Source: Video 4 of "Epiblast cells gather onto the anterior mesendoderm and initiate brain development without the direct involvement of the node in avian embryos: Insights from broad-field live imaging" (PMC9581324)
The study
The authors use live imaging of cultured early chicken embryos, and grafts of tissue from Japanese quail embryos, to study how cells of the anterior epiblast (upper cell layer) behave during early brain development. The node is the thickened tissue at the anterior end of the primitive streak at stage 4.

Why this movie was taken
It documents the tissue handling used for the grafts. The donor is a stage 4 quail embryo, the host a chicken embryo; the intended graft site is anterolateral. The donor lies hypoblast side up in the hole of a filter paper disk on thin albumen-soft agar, and a tungsten needle is used. It is a single-view colour video without printed labels; the first half concerns the donor. No fluorescent marker is described for this movie. Playback is at real-time speed with some sequences omitted; the whole procedure takes 4-5 min in skilled hands. No scale is given. The available caption is cut off, so later handling details are uncertain.

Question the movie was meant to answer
How is a node isolated from a donor embryo and placed at a chosen position in a host embryo?

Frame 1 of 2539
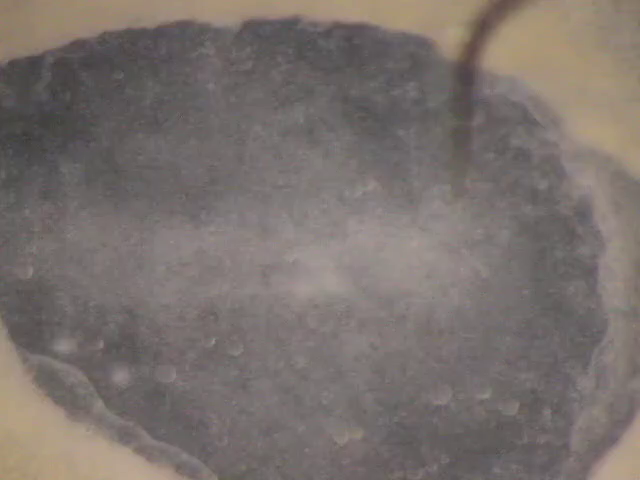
The donor is a living stage 4 quail gastrula, a thin sheet in which epiblast cells move to the midline, enter the primitive streak and leave it as mesoderm and definitive endoderm. At the streak's anterior end is the node, where prospective notochord, prechordal and axial endoderm cells gather. In other work, the stage 4 avian node acts as an organizer: grafted elsewhere, it can induce neural tissue and pattern a second axis, partly by secreting BMP antagonists such as chordin. Here the procedure prepares that test by moving a quail node to an anterolateral site in a chick host, where quail cells can be told apart from host cells.

The donor appears uncut. Its translucent area pellucida is surrounded by an opaque, scalloped border, probably yolk-laden area opaca. A diffuse paler band along the midline fits the streak, where packed, ingressing cells thicken the sheet and scatter more light. The node probably lies within the brighter part of this band, but its limits are not resolved. The hypoblast faces up, so the deep layer covers the epiblast; scattered round bodies are probably yolk-rich cells or droplets. The blurred needle is still above the tissue, and no incision is visible.

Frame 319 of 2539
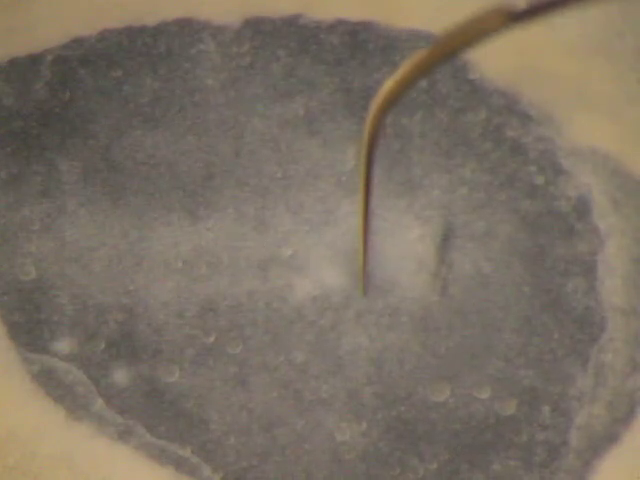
The node region is losing its continuity with the epiblast and deep layer in front of it: repeated needle strokes across the midline, near the anterior end of the pale band, have opened a narrow slit. The slit looks dark because the light-scattering cell layers have parted there. The first passes leave only a faint mark, and the tissue visibly parts only after several strokes along the same line, around frame 200. Cell junctions and matrix therefore probably give way step by step. Since the hypoblast faces up, the needle meets this deep layer before the middle cells and epiblast; whether every layer is severed cannot be seen.

The slit is widest just as the needle leaves it, then narrows slightly and stays so. The sheet probably relaxes only locally, with the soft agar and still-intact sides limiting recoil. No healing or cell migration is evident, as expected at this timescale.

The needle then works across the midline posterior to the slit, where a fainter line briefly shows as it draws back, so separation of node from streak is beginning. The pale, thick tissue between the two lines is probably the node, which narrows its location; its lateral connections still look uncut.

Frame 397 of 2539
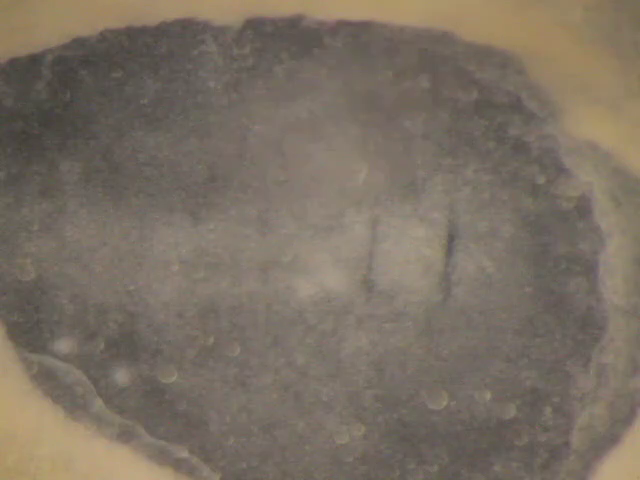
The node is now cut off, at least partly, from the primitive streak behind it as well as from the tissue in front. As the needle lifts, the faint posterior line stands out as a second thin slit across the pale midline band. It runs through the streak's continuous mass of ingressing cells, so it sets how much streak goes with the node, and probably keeps most other mesoderm precursors out of the graft.

The needle then retraces the anterior slit, which comes out longer and darker. This further pass probably severed cell contacts and matrix, perhaps including the epiblast and its basement membrane, that the earlier strokes had left. The fainter posterior slit may be shallower, or its thicker edges may stay closely apposed.

The tissue between the slits neither shifts nor curls, and their spacing barely changes. Its uncut lateral sides probably still hold it in the sheet, with the agar supporting it.

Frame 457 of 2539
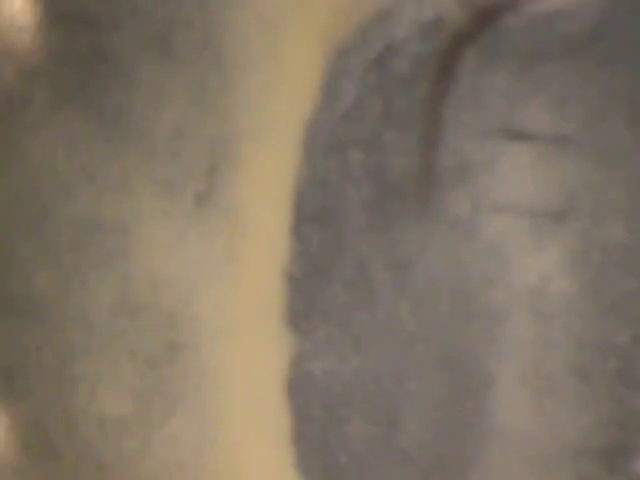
The node is still attached at its sides, and the tissue itself barely changes over this interval. The whole donor is turned about a quarter turn, and the piece between the slits turns with it without slipping, twisting or lifting. This supports the earlier idea that uncut lateral tissue holds the node in the sheet, although adhesion to the agar could also contribute.

Both slits persist at about the same spacing, the anterior one still darker. The cut edges neither gape further nor reseal, so little tension is probably left to release along the axis. Wound closure by actin contraction and cell crawling usually takes minutes or longer in other embryonic epithelia, so its absence here is expected.

The streak now shows as a narrow pale band running back from the posterior slit, which strengthens the view that this cut separates node from streak. The needle now hangs beside the node, parallel to the midline, probably for a lateral cut through the flanking epiblast, mesoderm and deep layer. No such opening is visible yet.

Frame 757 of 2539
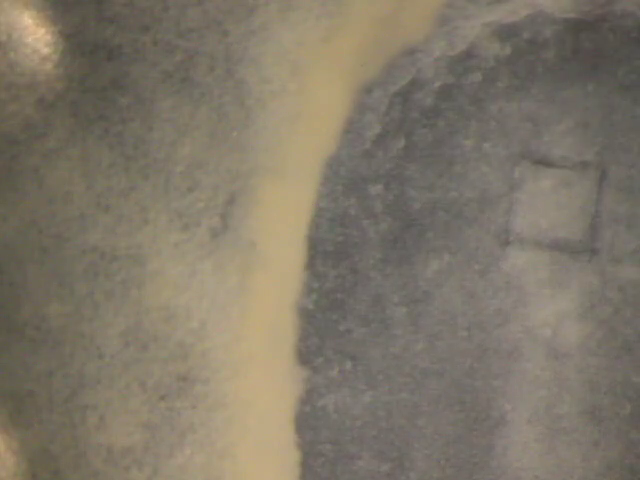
The node is now outlined on all four sides, so its lateral links to the neighbouring epiblast, mesoderm and deep layer have been at least partly cut. The needle works along one flank and then the other, leaving thin dark slits that join the anterior and posterior cuts into a nearly square outline. The streak's pale band continues behind it. The block probably contains all the node's layers, including prospective notochord and endoderm cells, so they could be transferred together with their signalling neighbours.

The block neither shrinks, curls nor drifts. This weakens the earlier idea that uncut sides were the main hold: adhesion below, perhaps to the vitelline membrane or agar, or uncut epiblast and basement membrane at the bottom, probably keeps it in place. The first flank's slit is fainter, so that side may be less completely cut. The slits stay narrow, suggesting little tension is released, and no resealing is visible.

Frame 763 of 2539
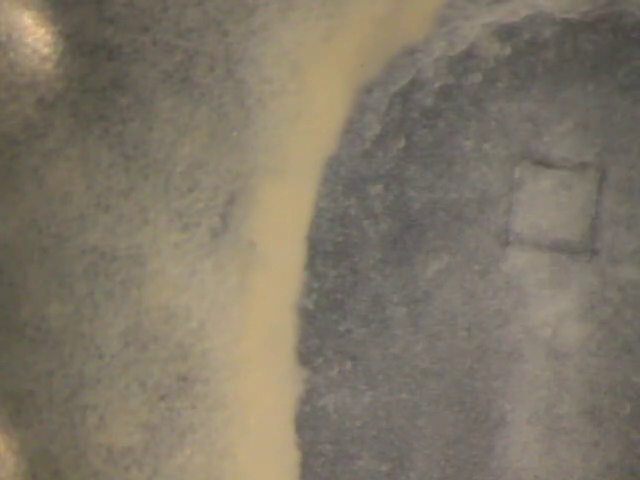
The isolated node block does not visibly change over these six frames, a fraction of a second at ordinary video rates. With the needle out of view, the block keeps its near-square outline and its place at the front of the streak's pale band, so something other than the needle is holding it. That fits the earlier suggestion of adhesion underneath or an uncut bottom layer, but cannot tell the two apart.

All four slits keep their width, with no further recoil or closure. The fainter flank reads slightly more clearly, but the difference is within image noise and does not show that more tissue has parted. The interval is too short to test slower relaxation, wound closure or cell movement, and says nothing about whether the node's cells have kept their organizer activity.

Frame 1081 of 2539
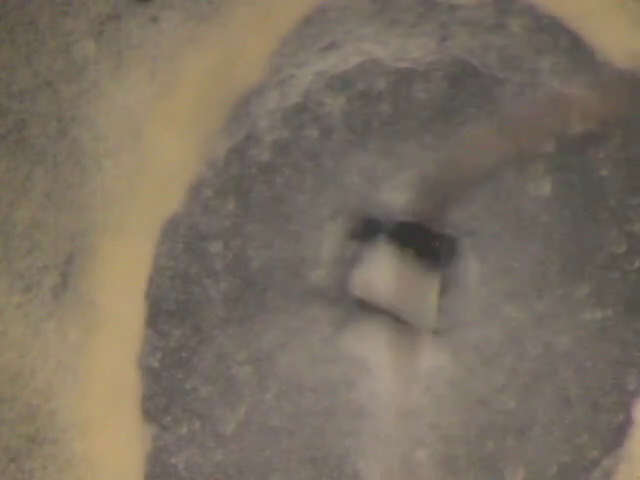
The node is coming free through its full depth, and its last strong tie appears to be to the streak. The movie cuts early in this interval: after the omitted step the anterior slit is already a clear dark gap, so epiblast and basement membrane there have probably been severed, but that cut itself is not shown. As the needle works along both flanks, the block is pushed back over the streak several times as a pale, blurred flap, and each time settles into place. Its posterior edge therefore acts as a hinge, supporting the earlier suspicion that this cut was shallow. Little now holds the block from below; whether it was held there before the omitted step cannot be told.

The node bends without breaking up, so cell adhesion and matrix probably hold its layers together, keeping them available for transfer as one piece. The opening narrows only when the block returns, so this is not healing.

Finally the needle reaches round one flank to the posterior edge, and the block is left tilted in the hole with a dark slit reopened behind it. The hinge is probably giving way, but complete release is not yet shown.

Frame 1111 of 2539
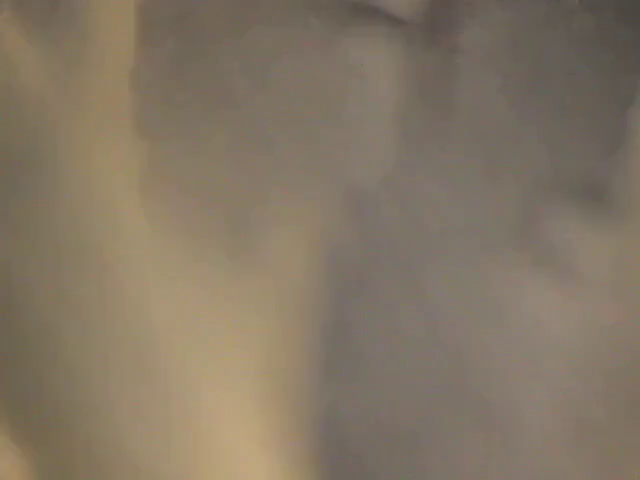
The node now rests as a separate block in its hole, held at most by a corner of its posterior edge. As the needle withdraws, the block slips slightly forward: the anterior gap narrows, and the slit behind it opens wider on one side. This supports the earlier view that the hinge to the streak is giving way, though a remaining strand or contact underneath cannot be excluded. Once the needle is clear, the block stays still and keeps its corners, so its cells and matrix still cohere and no elastic recoil or healing shows.

The view then moves toward the tail end, where the streak's pale band runs from the posterior slit almost to the tapered end of the area pellucida. That fits a fully extended stage 4 streak and confirms that the block came from its anterior tip. In other work, streak elongation accompanies this pear shape.

The last image is blurred or blended with another scene, so it cannot show whether the node has been lifted out.

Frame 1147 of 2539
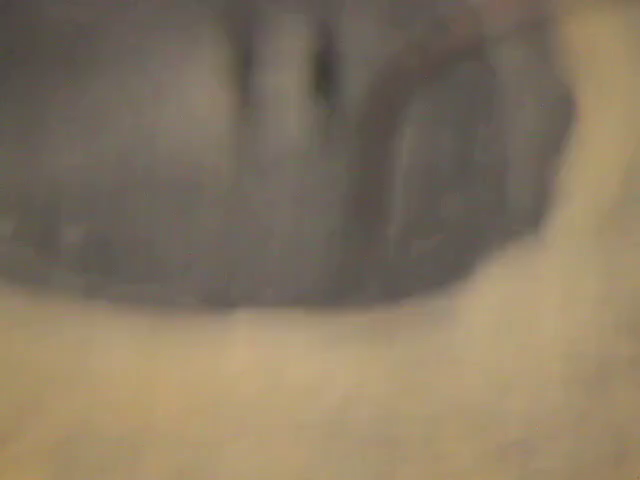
The node is still in the donor, so the earlier blur was movement of the dish and not its removal. The donor has been turned back by about a quarter turn, and when the view sharpens the block sits as a compact, pale square in its hole, in line with the streak behind it. The gap in front is wide and dark, the posterior one narrower, and the flank gaps thin in places. The posterior gap now runs along most of the block's edge, strengthening the case that the streak hinge has mostly given way, but a corner strand or contact below could remain.

The block keeps straight sides through the turn, so cell junctions and matrix probably still hold its layers together. The surrounding epiblast may hold the hole open: in other work, area opaca edge cells crawl outward on the vitelline membrane and maintain tension in the embryo (PMC9490332). Needle displacement could also explain the gap.

As the dish keeps moving, the block travels with the embryo without falling out, while the out-of-focus needle hangs above the tissue without touching it. No lifting, closure or cell migration is visible.

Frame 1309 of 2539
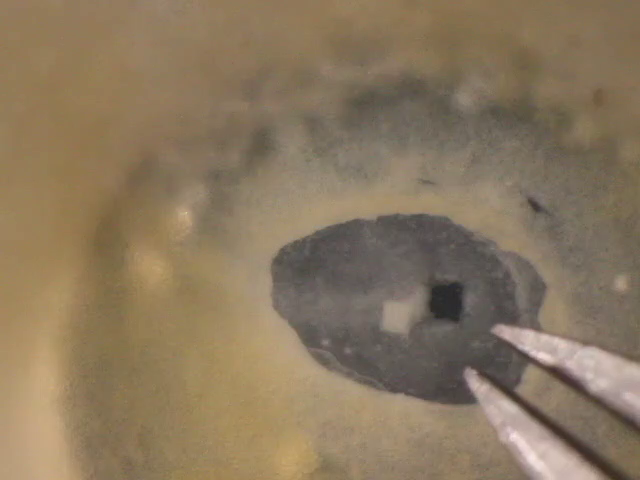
The node is now a free explant, no longer joined to the donor. The needle enters the gap behind it and sweeps forward, tipping it onto one flank. The node then leans out of the hole and finally lies wholly outside, on the deep layer beside the front of the streak. The last step is not shown, but no corner strand remains, so the streak hinge has gone. The hole looks evenly dark to its floor, so every cell layer probably came away, perhaps leaving only the transparent vitelline membrane.

The explant keeps its square shape through this handling, so its layers still cohere; its pale density fits tightly packed cells scattering light. Which face is up and which edge was anterior can no longer be read, although both could matter to a graft's polarity.

The hole neither shrinks nor rounds, so no wound closure shows. In other work, chick embryos can rebuild a removed node over hours. Forceps approach without visibly gripping the tissue.

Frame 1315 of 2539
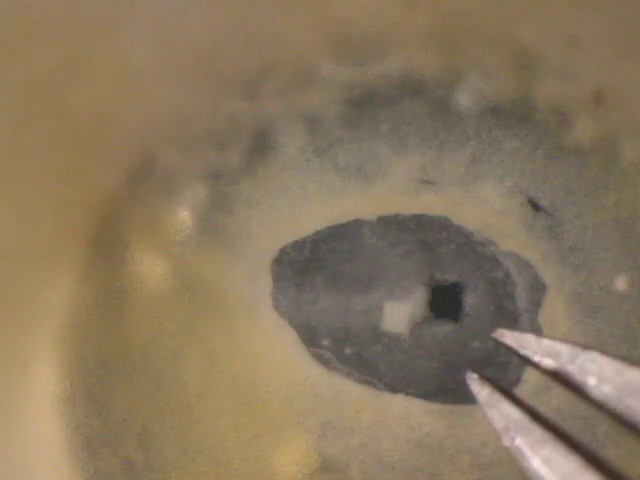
The free node explant and the donor do not visibly change over these six frames, a fraction of a second at ordinary video rates. The explant stays a compact, straight-sided block on the deep layer beside the front of the streak, and the square hole ahead of it keeps its size and corners. The forceps tips shift slightly while the embryo stays still, so they are not yet gripping or pulling on the tissue.

The explant rests without being held, probably by light surface adhesion and a thin film of fluid, which says nothing about new cell junctions forming. The interval is too short to test wound closure or the explant rounding up, which cut embryonic tissues in other work often do over minutes to hours.

A faint curved edge along one flank of the hole, present in both frames, may be deep layer loosened during the dissection, but it is too indistinct to be sure.

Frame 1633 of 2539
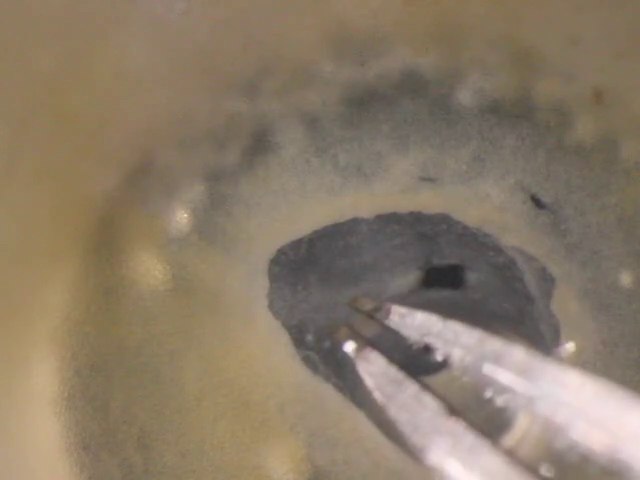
The free node is afloat and is then gathered for transfer, holding together as a tissue throughout. After an omitted step it appears on edge beside the hole, turns flat and drifts back onto the streak while the forceps tips stay clear of it. Fluid, probably a drop added with the forceps, must therefore be moving it, which confirms that no cell layer tethers it to the donor. Because it can roll this way, its original upper face and anterior edge are no longer assured, and both could matter to a graft's polarity.

The tips then straddle the node, and it moves with them off the streak toward the posterior flank. As they close, it narrows from a pale square to an elongated block lying between them, probably by tilting rather than by losing cells, though gentle squeezing could contribute. In the last images it is still visible there as a pale patch; lift-off is not yet shown. The tips darken where they enter the fluid, so capillary fluid may carry this soft tissue with little crushing.

The donor's hole narrows across the midline and lengthens along it, partly recovers, then narrows again as the forceps move. This suggests refraction by fluid bent around the forceps, or elastic strain in the sheet, rather than wound closure.

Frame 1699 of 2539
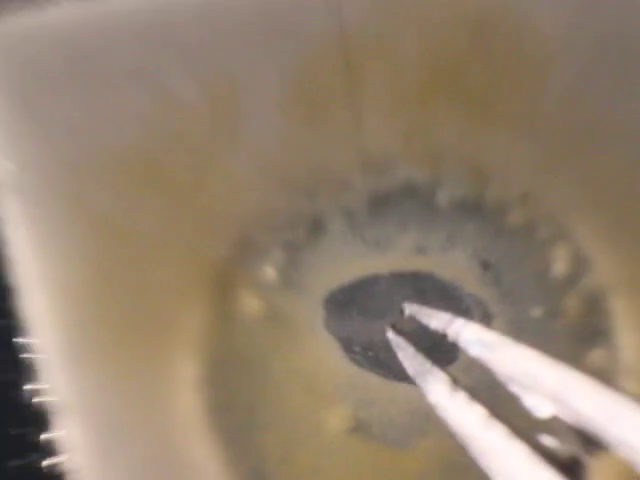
The node is almost certainly leaving the donor, carried in a small fluid film between the forceps tips. It can be followed as a pale brown, elongated patch spanning the gap as the tips draw out of the fluid and rise, keeping its place between them while it dims and loses its sharp edges. No loose block remains on the exposed deep layer. Once the tips are well above the tissue its outline can no longer be told from the film. Surface tension would hold this soft tissue without firm squeezing, sparing its cells and keeping the layers together.

As the tips leave the fluid, the hole skews, lengthens across the midline, then returns within a fraction of a second to a near-square with sharp corners. The curved fluid edge beside the forceps disappears at the same time, which favours bending of light by the meniscus, though elastic pull on the sheet may add to it. Either way, the earlier narrowing was not wound closure.

The view then widens, and the donor sheet still lies flat, its area pellucida bounded by opaque tissue.

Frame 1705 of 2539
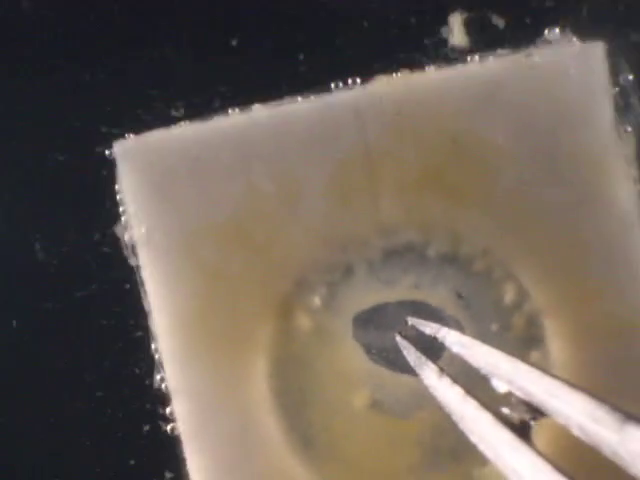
The donor, and the node it has almost certainly given up, do not visibly change over this fraction of a second. The area pellucida looks smaller only because the view widens, since the opaque tissue and the paper frame shrink with it; the sheet itself has not contracted. The forceps tips stay over it with a small brownish film bridging their ends and a dark gap behind. The node cannot be resolved in that film at this magnification.

The wider view shows how the donor is supported. The thin area pellucida lets the dark background through, while the surrounding tissue is pale and yellowish, probably from yolk-rich area opaca cells and leftover yolk. The filter paper encircles this tissue. In other work, such paper grips the vitelline membrane, to which the area opaca edge cells adhere, keeping the epiblast spread. That probably helped the sheet stay flat during cutting, but tension cannot be judged here.

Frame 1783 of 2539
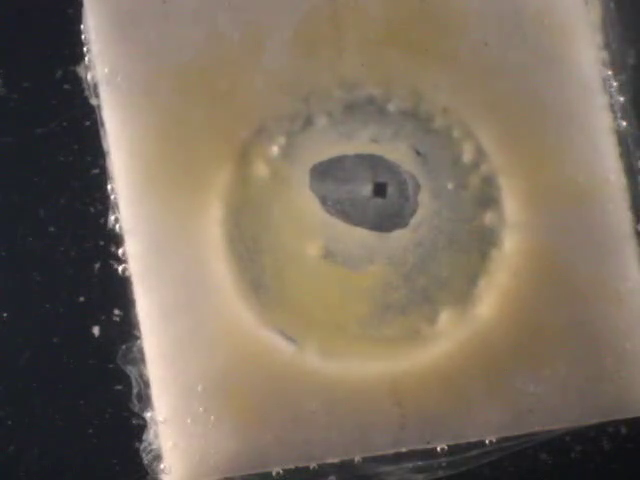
The donor has now lost its organizer region as one compact block, and the rest of the gastrula stays intact. Once the forceps rise away, a single sharp-edged square hole remains at the front of the pale streak, and no loose piece lies on the area pellucida. This strengthens the inference that the node left with the forceps, although it cannot be resolved between the tips and could be overlooked against the opaque tissue.

With the whole area pellucida in view, the streak runs from near its narrow posterior end to the hole, whose centre lies about two-thirds of the way forward, with uncut tissue ahead. That fits removal of the streak's anterior tip at stage 4, sparing most of the streak and the anterior epiblast.

The area pellucida keeps its pear shape and size as the dish moves, and the hole stays square. The sheet therefore neither collapses nor visibly starts closing the wound; attachment around its margin probably keeps it spread.

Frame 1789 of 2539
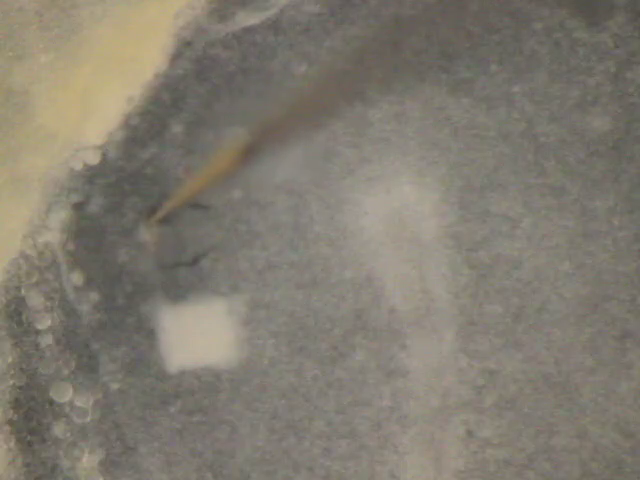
The movie has cut to what is almost certainly the chick host, and a second organizer now lies near its own. The host keeps an uncut pale streak with a broader, brighter front end, probably its intact node. Well to one side, near the yolk-rich cells of the area opaca, rests a compact pale block, very likely the quail node. This supports the earlier inference that the forceps carried it, although the transfer is not shown. Its square shape suggests its layers still cohere; a fainter flange at its anteromedial corner is probably a thinner rim of one layer.

Just ahead of the block, two short slits run roughly parallel, about a graft's width apart, and the needle tip touches the tissue at their lateral side. They probably outline a patch of host tissue to be opened, giving the graft access to host epiblast; how many layers they cut cannot be seen. In other work, a node grafted at the area pellucida margin, level with the host node, is placed there to test induction in host tissue (PMC2762894), and distance from the host node helps separate their effects. Within this scene the needle shifts only slightly, and neither graft nor slits visibly change.

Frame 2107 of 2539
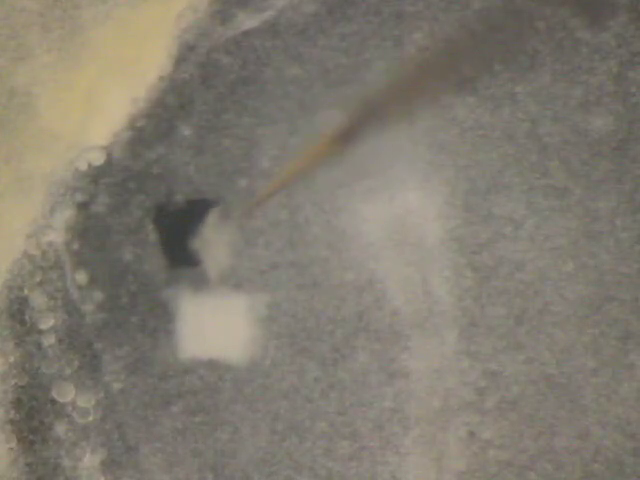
The host's anterolateral tissue is being opened to receive the graft. The needle first parts the lateral side, joining it to the anterior slit, and the patch is briefly lifted toward the midline from its lateral edge before falling flat. The needle then moves to the anteromedial corner; the anterior and posterior cuts gape, and the patch swings back toward the midline and tail as a pale, narrowed flap, probably tilted or folded so that its stacked cell layers scatter more light. Its medial to posteromedial edge probably still acts as a hinge.

The exposed gap is evenly dark, like the donor's full-depth hole, so the epiblast has probably been cut along with the deep layer, and the node would fill a gap and meet host epiblast edge to edge. The vitelline membrane may remain beneath.

Between these steps the needle pushes the presumed quail node forward by about half its width and turns it slightly, so it has not attached to the host. It keeps its square shape, and the host's own node stays uncut.

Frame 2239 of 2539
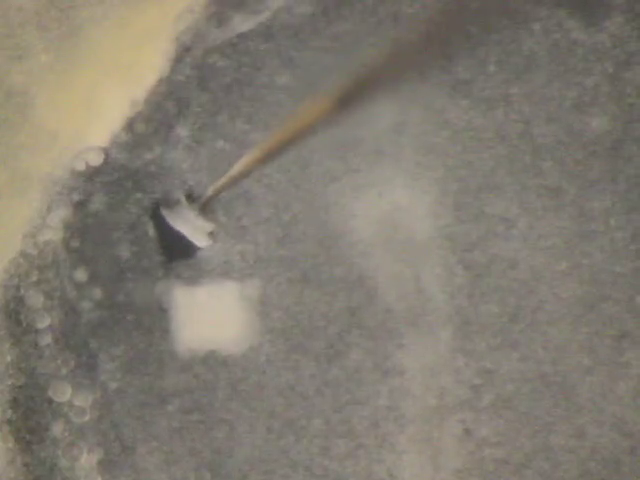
The host patch is losing its remaining ties, so the site for the quail node is becoming a full opening. The needle works at the patch's medial side and anteromedial corner, and the patch folds back toward the tail, drops flat into its hole, tips laterally, lies back again, and ends rolled on edge with a dark gap on its posterolateral side. Swinging in such varied directions suggests that the medial hinge is now mostly cut, though a link near the needle could remain. The hole seems to fill only when the patch falls back into place, so this is not healing.

When flat, the patch nearly matches the surrounding tissue; on edge it turns bright, as expected of a thin, coherent sheet seen through more cells. The presumed node looks bright even when flat, consistent with its thicker, more densely packed layers. It stays square and outside the hole, so it has not yet been grafted. The host's own node remains uncut.

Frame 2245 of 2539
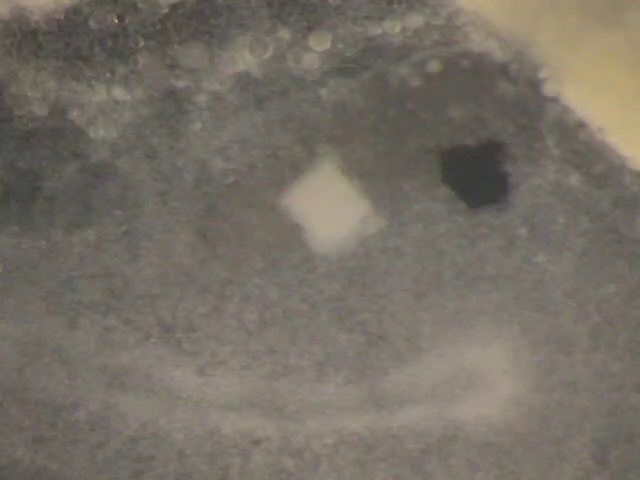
The host's anterolateral site is now an empty, full-depth opening ready for the quail node. The movie has cut across an omitted step and the host is turned about a quarter turn, so removal of the patch is not shown. Its last ties have evidently gone, because no folded tissue remains in or beside the hole. The evenly dark floor supports loss of the epiblast along with the deeper layers, perhaps leaving only the vitelline membrane.

The presumed quail node has turned by roughly 45 degrees relative to the host axis and lies farther behind the hole, confirming that it has not attached. It stays compact and is only slightly larger than the hole, about a tenth in width, so its edges could meet the host's cut epiblast closely, which should favour healing, though some margin may overlap. A fainter flange persists at one corner. The hole keeps angular corners, without visible closure, though the omitted time is unknown.

The host's streak shows a darker line between paler ridges, probably the primitive groove, leading to its own uncut node.

